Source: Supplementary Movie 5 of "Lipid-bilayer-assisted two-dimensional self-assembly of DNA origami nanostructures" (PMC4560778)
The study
The authors place DNA origami units of designed shapes on a mica-supported bilayer of the zwitterionic lipid DOPC, in Mg2+-containing buffer, and use high-speed atomic force microscopy (AFM) to study how the units arrange and behave there. It is a cell-free system.

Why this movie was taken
It follows a dense layer of cross-shaped units over time. Each of the four edges of the cross carries single-stranded T4 tails (four thymines) to prevent end-to-end stacking between units. For such samples, a 10 nM origami solution was incubated on the bilayer for 15 min at room temperature, then imaged in buffer (20 mM Tris pH 7.6, 1 mM EDTA, 10 mM MgCl2) without rinsing. There is a single panel and no fluorescent marker; grey level reports surface topography (normally brighter is higher; no height scale is printed). Field 800 × 600 nm, one frame every 5 s, printed clock 0 to 150 s; playback is ten times faster than real time.

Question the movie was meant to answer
How does the arrangement of the units behave over time, and does it stay the same at every position?

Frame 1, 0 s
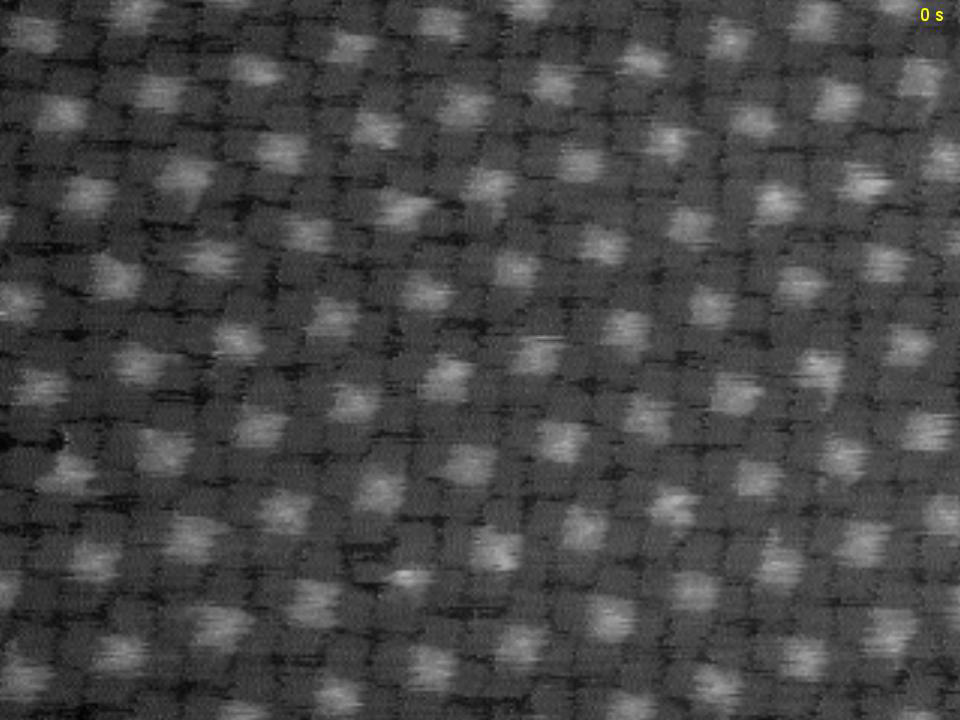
The system is a two-dimensional crowd of DNA origami crosses adsorbed on a fluid DOPC bilayer. Each cross is a folded DNA scaffold with four arms. In cross designs of this type two DNA ribbons overlap at the middle, which probably explains why each unit has a tall centre and lower arms. DOPC carries no net charge, so Mg2+ probably bridges lipid phosphates and the DNA backbone. From other work, this hold is weak enough for origami to diffuse sideways and to exchange with solution. The T4 tails block blunt-end stacking between arm tips, so crowding and the fit between shapes should largely set the arrangement.

At the start the crosses already form an ordered, near-square lattice. Their raised centres sit roughly 70 to 80 nm apart, less than the roughly 100 nm span expected for such a cross, so the arms must lie side by side in the spaces between neighbours, like interlocking plus signs. Thin low seams mark the unit borders.

The packing is not perfect. A deeper gap opens at the left edge, and a small, misshapen centre lies beside another gap in the lower part of the field, perhaps a damaged or moving unit. One frame cannot show motion; the test is whether units keep their places, especially near such defects.

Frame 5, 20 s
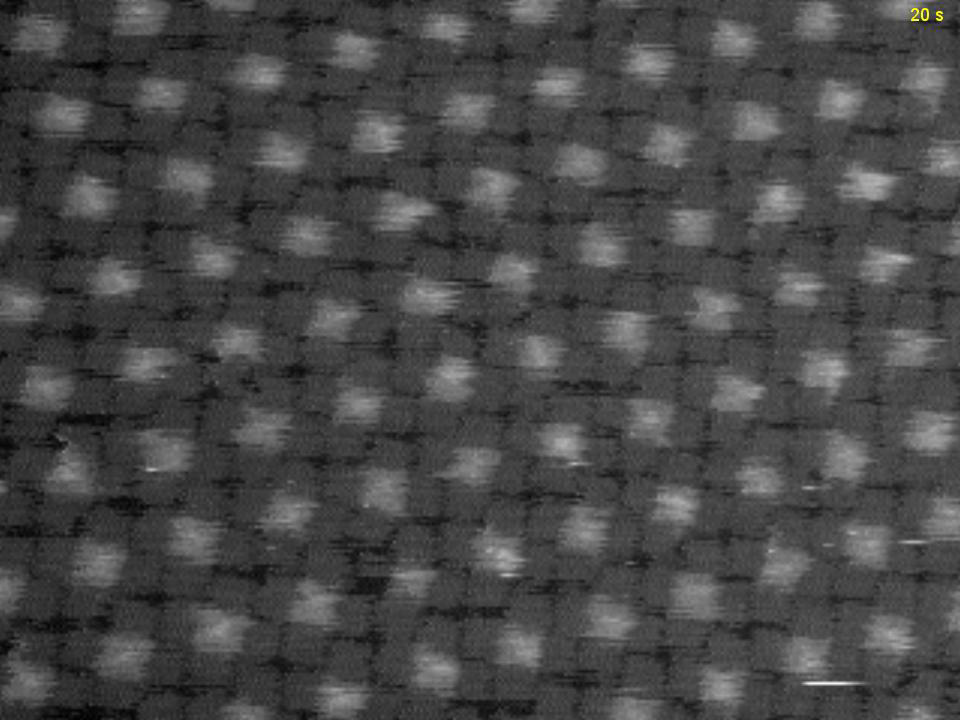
The lattice holds: over 20 s the crosses keep the same neighbours, and no raised centre within the field disappears or hops to another site. The shared offset of a few nanometres is probably stage drift. Each unit is probably caged, because its arms lie beside those of its neighbours and it cannot move far unless they yield. The low seams do change width and outline from scan to scan, so the units probably jiggle within their cages, although line noise adds to this.

The looser spots are at the defects. The deep gap at the left edge has shrunk to a small notch, perhaps because an arm or unit from just outside the field shifted in. Beside the misshapen centre, the other gap persists but keeps changing shape, which suggests nearby arms have spare room. That unit stays in place, which weakens the idea that it is moving; damage or a partial fold remains possible. Brief one-line bright streaks could be loose DNA or tip disturbance.

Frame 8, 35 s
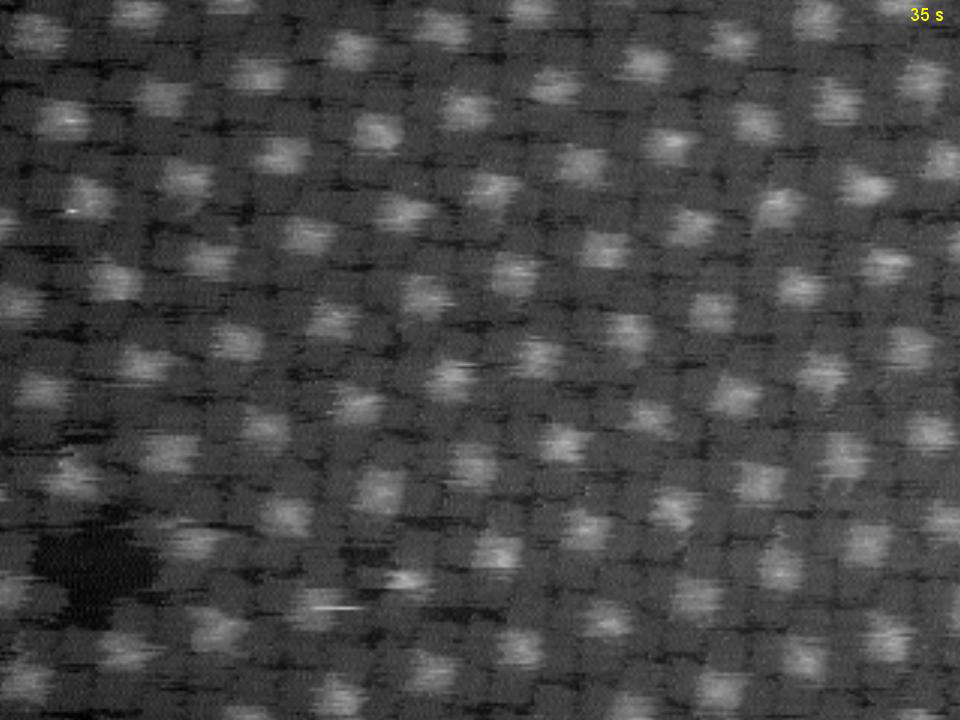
One cross has left the lattice, so the crowd is not fully locked. At 25 s its raised centre still sits in the lower left part of the layer; by 35 s the site is a deep, cross-shaped vacancy about 100 nm across, matching one whole unit. At 30 s the centre is still imaged but its upper arm is missing beyond a bright scan line, so the unit probably left mid-scan, within seconds, if lines were recorded upward.

No extra unit appears in the layer, but the vacated site is only one lattice step from the field edge. The cross could have been released into solution, which weak Mg2+ bridging to the lipid would allow. It could equally have slid into the edge site just after the unit there moved out of view; that site would look occupied either way. The bright line at the moment of loss leaves room for a push from the tip.

The rest of the lattice keeps its order, and the hole has not collapsed. The cross just above it sits about 3 to 4 nm closer to the vacancy, only slightly beyond the usual scatter, while the gap on its far side has widened, suggesting its cage has loosened. The misshapen unit, by contrast, has stayed, so that defect was not the first place to fail.

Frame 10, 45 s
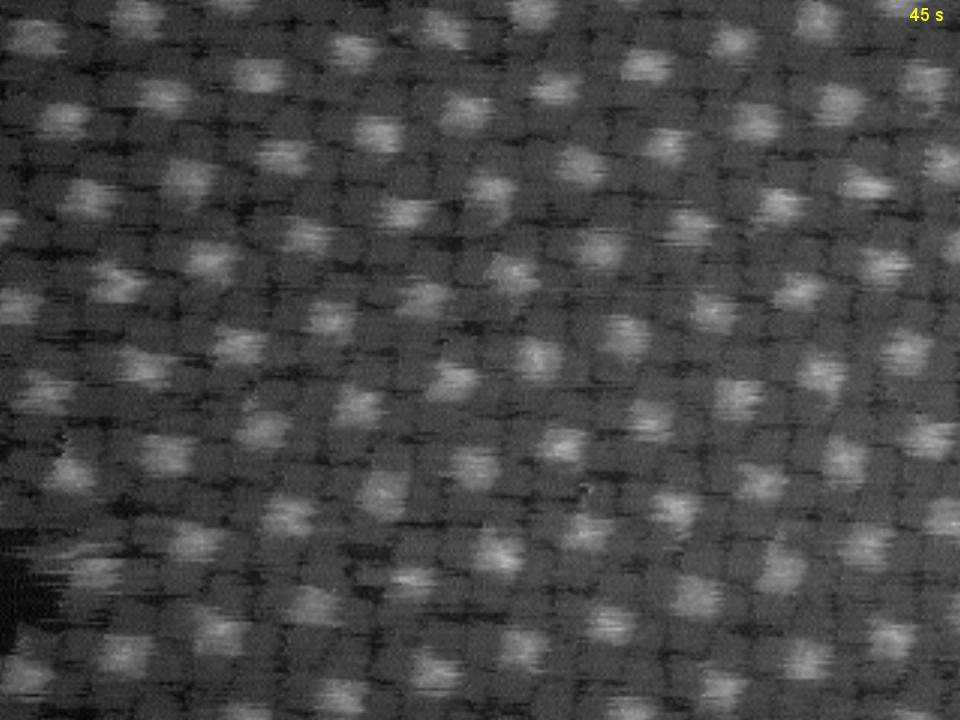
The vacancy has moved one lattice site: the cross at the left edge appears to have hopped sideways into the hole, leaving a new deep gap behind it. At 40 s the hole is still open and that neighbour still sits at the edge, with streaked scan lines reaching toward the hole that suggest it was restless. By 45 s a raised centre fills the site, so a shift of about 70 nm took no more than about 5 s. Adsorption of a new cross while the edge unit left is possible, but needs two events.

Weak Mg2+ bridging on fluid lipid probably lets a cross slide once an empty neighbour site opens its cage. The newcomer's vacancy-facing side still looks streaky, as if that arm is mobile, while the cross above has eased back and its far gap has narrowed. Well-packed regions keep their sites.

A slide of this kind could also explain the first loss, since a cross that moved to or beyond the edge would leave the same hole.

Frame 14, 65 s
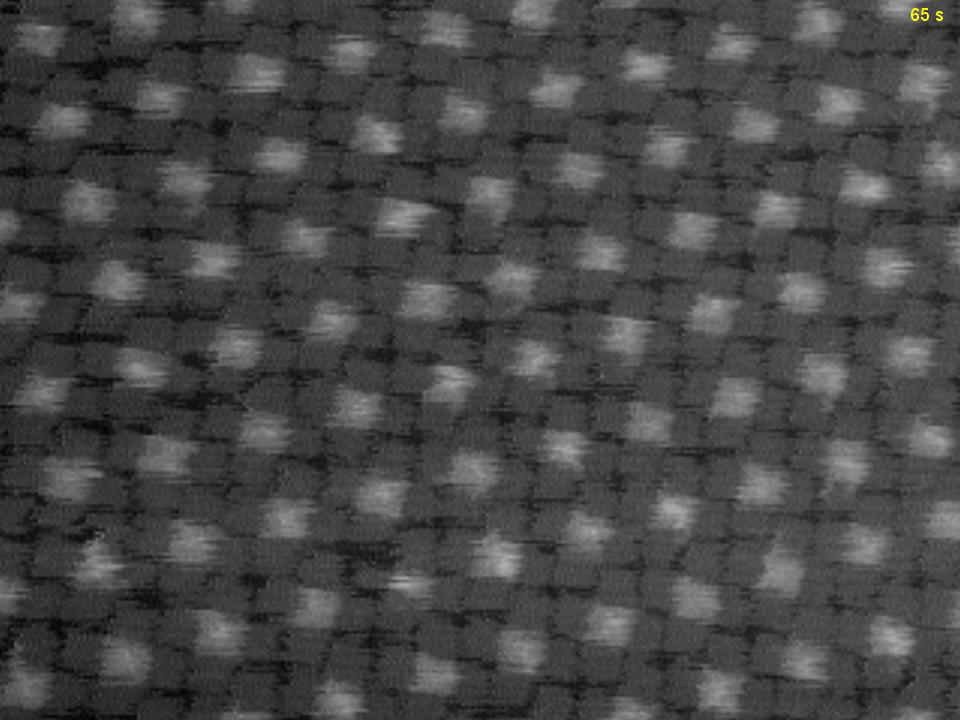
The vacancy moves again, and this time one cross can be followed. The cross just above the old hole carries a ragged upper arm; by 60 s a cross with that same feature sits one site lower, about 75 to 80 nm away, so it very probably hopped rather than being replaced from solution. At 50 s the earlier newcomer still occupies that lower site. At 55 s only its lower half is imaged, with a hole above and the edge gap already partly closed: if lines run upward, it left mid-scan, probably sliding back to the edge, where a centre is again seen at 60 s. The ragged cross then took its place.

The refilling of the ragged cross's own site is caught in the 60 s scan. The lower part of that site is still a deep hole, but above a bright, slanted trail running in from the field edge the upper part of a cross is already there. The trail fits a neighbour sliding in from the edge within about 0.1 s of scan lines, rather than landing from solution; by 65 s it is imaged whole.

By 65 s the lattice looks closed again. Each hop seems to free the next neighbour while well-packed regions keep their sites, so mobility is local and vacancy-driven. The misshapen unit still stays put.

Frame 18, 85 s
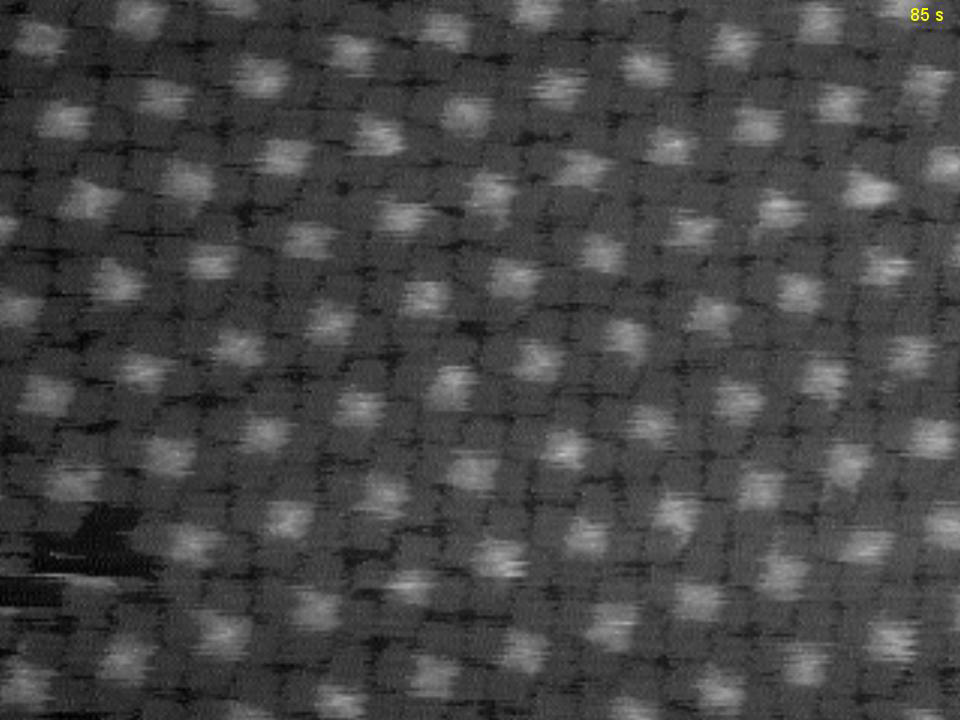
The quiet spell after the last refilling ends when two crosses leave their sites in one scan at the same weak edge. The ragged cross holds its place through 80 s, about 20 s after it arrived, while the gap beside the newcomer above it opens, narrows and reopens, so this corner stays loosely packed.

At 85 s the moves themselves seem to be caught mid-scan. If lines run upward, the unit at the field edge goes first: only the lower rim of its centre is imaged, then its site turns deep. About 0.2 s of scan lines later a bright line crosses both sites. Below it, the lower part of the ragged cross is still there beside the empty edge site; above it, the ragged cross's own site is empty and the edge side is no longer deep. That mirror pattern fits the ragged cross sliding sideways into the vacancy its neighbour had just opened, so an empty site can be used almost at once. Desorption or a push from the tip remains possible.

Elsewhere the crosses keep their sites, and the misshapen unit stays, supporting local, vacancy-driven mobility.

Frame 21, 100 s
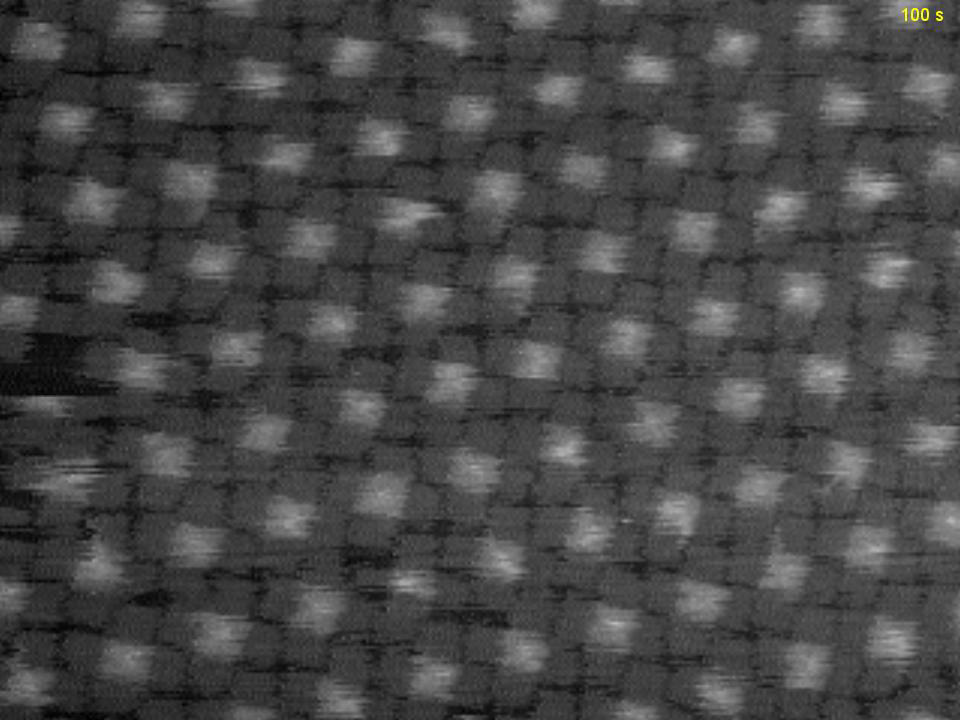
The ragged cross now reverses its hop, so movement between neighbouring sites goes both ways. At 90 s the lower scan lines show a cross at the left edge and a hole in the ragged unit's site. Above some bright streaks, the ragged arm is back in its old place and the edge side is deep. If lines run upward, the cross returned mid-scan, and by 95 s it is fully back, ragged arm included. This supports a sideways slide at 85 s over desorption. The edge site is also occupied again, probably by a unit from beyond the field.

By 100 s a second site has opened, about 145 nm away along the same edge: only the lower part of that cross is imaged, so it probably left mid-scan. Its destination is unseen; a slide beyond the field, perhaps into a vacancy there, or desorption would fit. The cross between the two sites looks streaky, as if its cage has loosened. The well-packed crosses elsewhere and the misshapen unit keep their sites.

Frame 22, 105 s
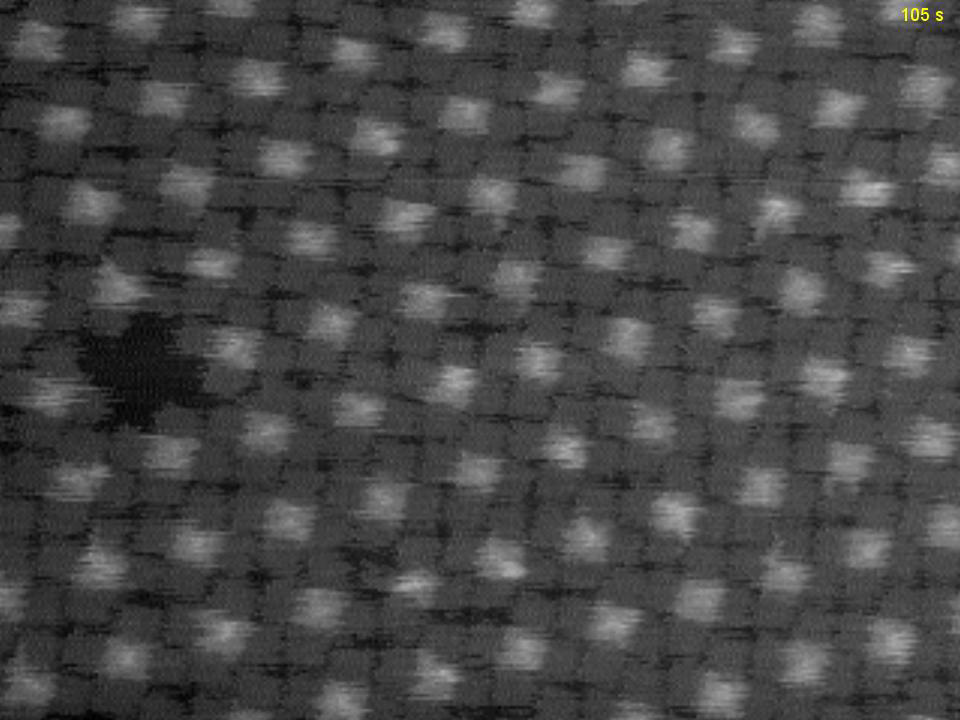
The vacancy moves one site inward: the cross beside the half-imaged edge unit has probably slid outward into its place. At 100 s that inner cross still holds its site, with a deep gap on its edge side. By 105 s a whole cross occupies the edge site, and the inner site is a deep, cross-shaped hole about 100 nm across. The two sites are roughly 75 nm apart, so this fits a single lattice hop within about 5 s. The edge unit could instead have returned while the inner cross desorbed, but that needs two events.

The edge cross has streaky scan lines on its vacancy-facing side, suggesting a loosely held arm, as after the earlier hop. The other crosses around the hole keep their sites and do not collapse into it, so interlocked neighbours probably still hold the lattice open. The restless cross below the edge site has shifted about 10 nm inward and looks steadier. Mobility now reaches a second row in from the edge, while the misshapen unit and distant crosses stay put.

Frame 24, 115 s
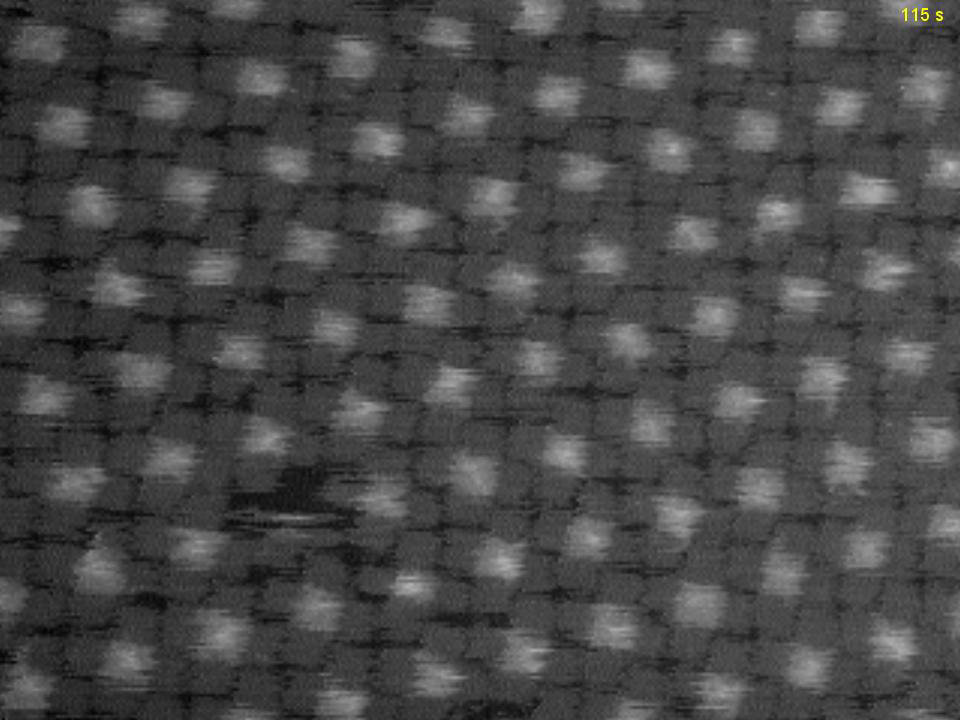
The vacancy keeps walking, now deeper into the layer, through about three single-site hops in 10 s. By 110 s the old hole holds a whole cross. The site just below it shows only the lower part of its unit, with a hole above, so that cross probably slid up about 75 nm mid-scan, if lines run upward.

By 115 s this site is refilled and the hole lies in a site diagonal to it, about 110 nm away. The simplest route is two hops: the cross beside the gap moved across into it, and the unit below that one moved up to replace it. The second hop seems to be caught in progress, with a lower arm and a bright streak left below the hole. A direct diagonal move or desorption plus adsorption is less likely.

The once-streaky edge cross looks steadier now that its neighbour site is filled, supporting caging by neighbours. Mobility therefore travels with the vacancy and is not confined to the edge of the field. The misshapen unit, now diagonal to the hole, has stayed, as have distant crosses.

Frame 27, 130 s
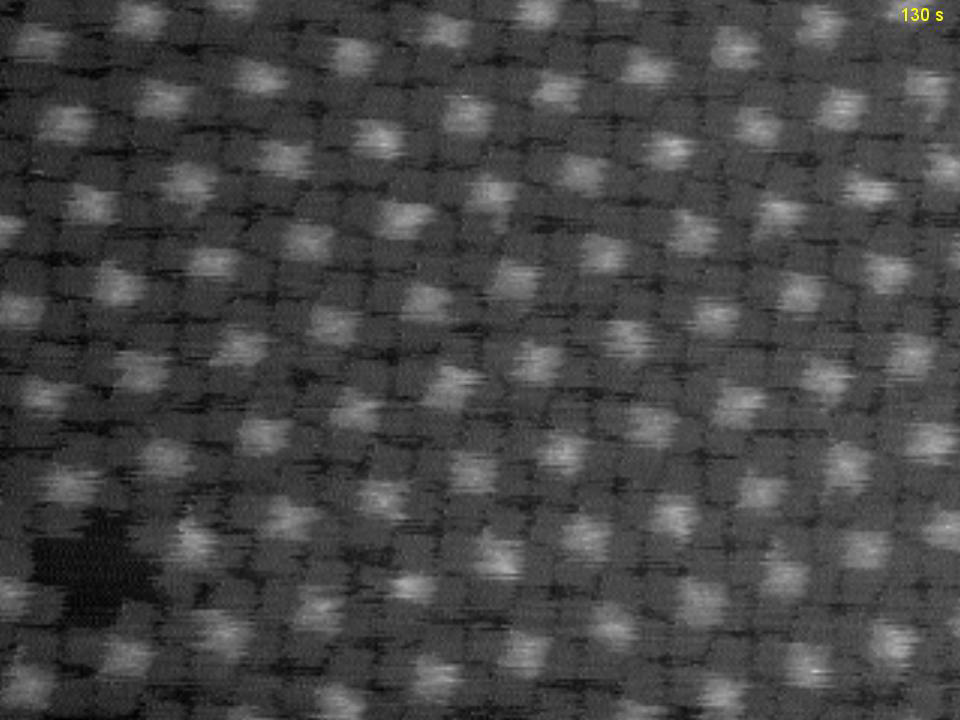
The vacancy turns back toward the edge, walking two lattice sites in 10 s, so its path looks like a back-and-forth walk rather than steady inward migration. At 120 s the hole is fully open. The cross below it is streaky and sits about 10 nm closer, with a gap behind it, so it was probably rattling in a loosened cage, but it does not hop.

At 125 s the cross on the hole's edge side seems caught jumping in: it is in its old site below a bright, slanted trail and in the former hole above it. The trail leads across into the hole over about 0.1 s of scan lines, if they run upward. Just above, a ragged arm already shows over the site it left, while the ragged cross's own centre has been imaged in its old place a little lower in the same scan. So the second hop followed the first within about 0.1 to 0.2 s, as expected if one departure frees the next unit, although one tip disturbance could have moved both. By 130 s the ragged cross stands there, about 80 nm inward, and its own site is a whole-unit hole, apparently where the first vacancy opened.

The cross below has settled and its gaps have narrowed, again supporting caging by neighbours. The misshapen unit and distant crosses stay put.

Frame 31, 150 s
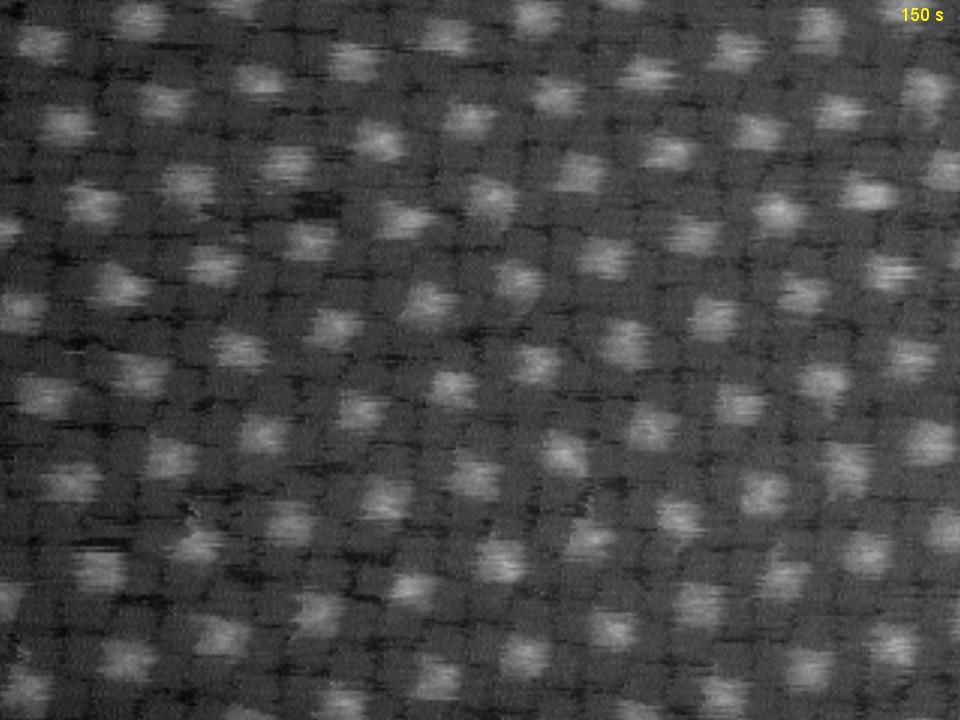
The vacancy closes, ending the movie with every visible lattice site occupied. It stays open and uncollapsed through 140 s, with ragged scan lines on its lower edge side suggesting that an arm there was rattling. By 145 s a cross has landed, but a deep gap marks its upper arm. By 150 s most of that gap has filled, so the arm may have been raised, folded or slow to settle between its neighbours.

The ragged cross and the crosses above and below keep their sites, so none of them hopped in. The edge neighbour may have slid in and been replaced, but adsorption is equally plausible, since the sample was not rinsed.

An arm-sized gap also appears deep in the ordered region at 150 s. No centre is lost there, so it may be only local arm movement. The misshapen unit remains. Overall, the lattice pattern persists while units hop or exchange chiefly around vacancies, so mobility depends on position.

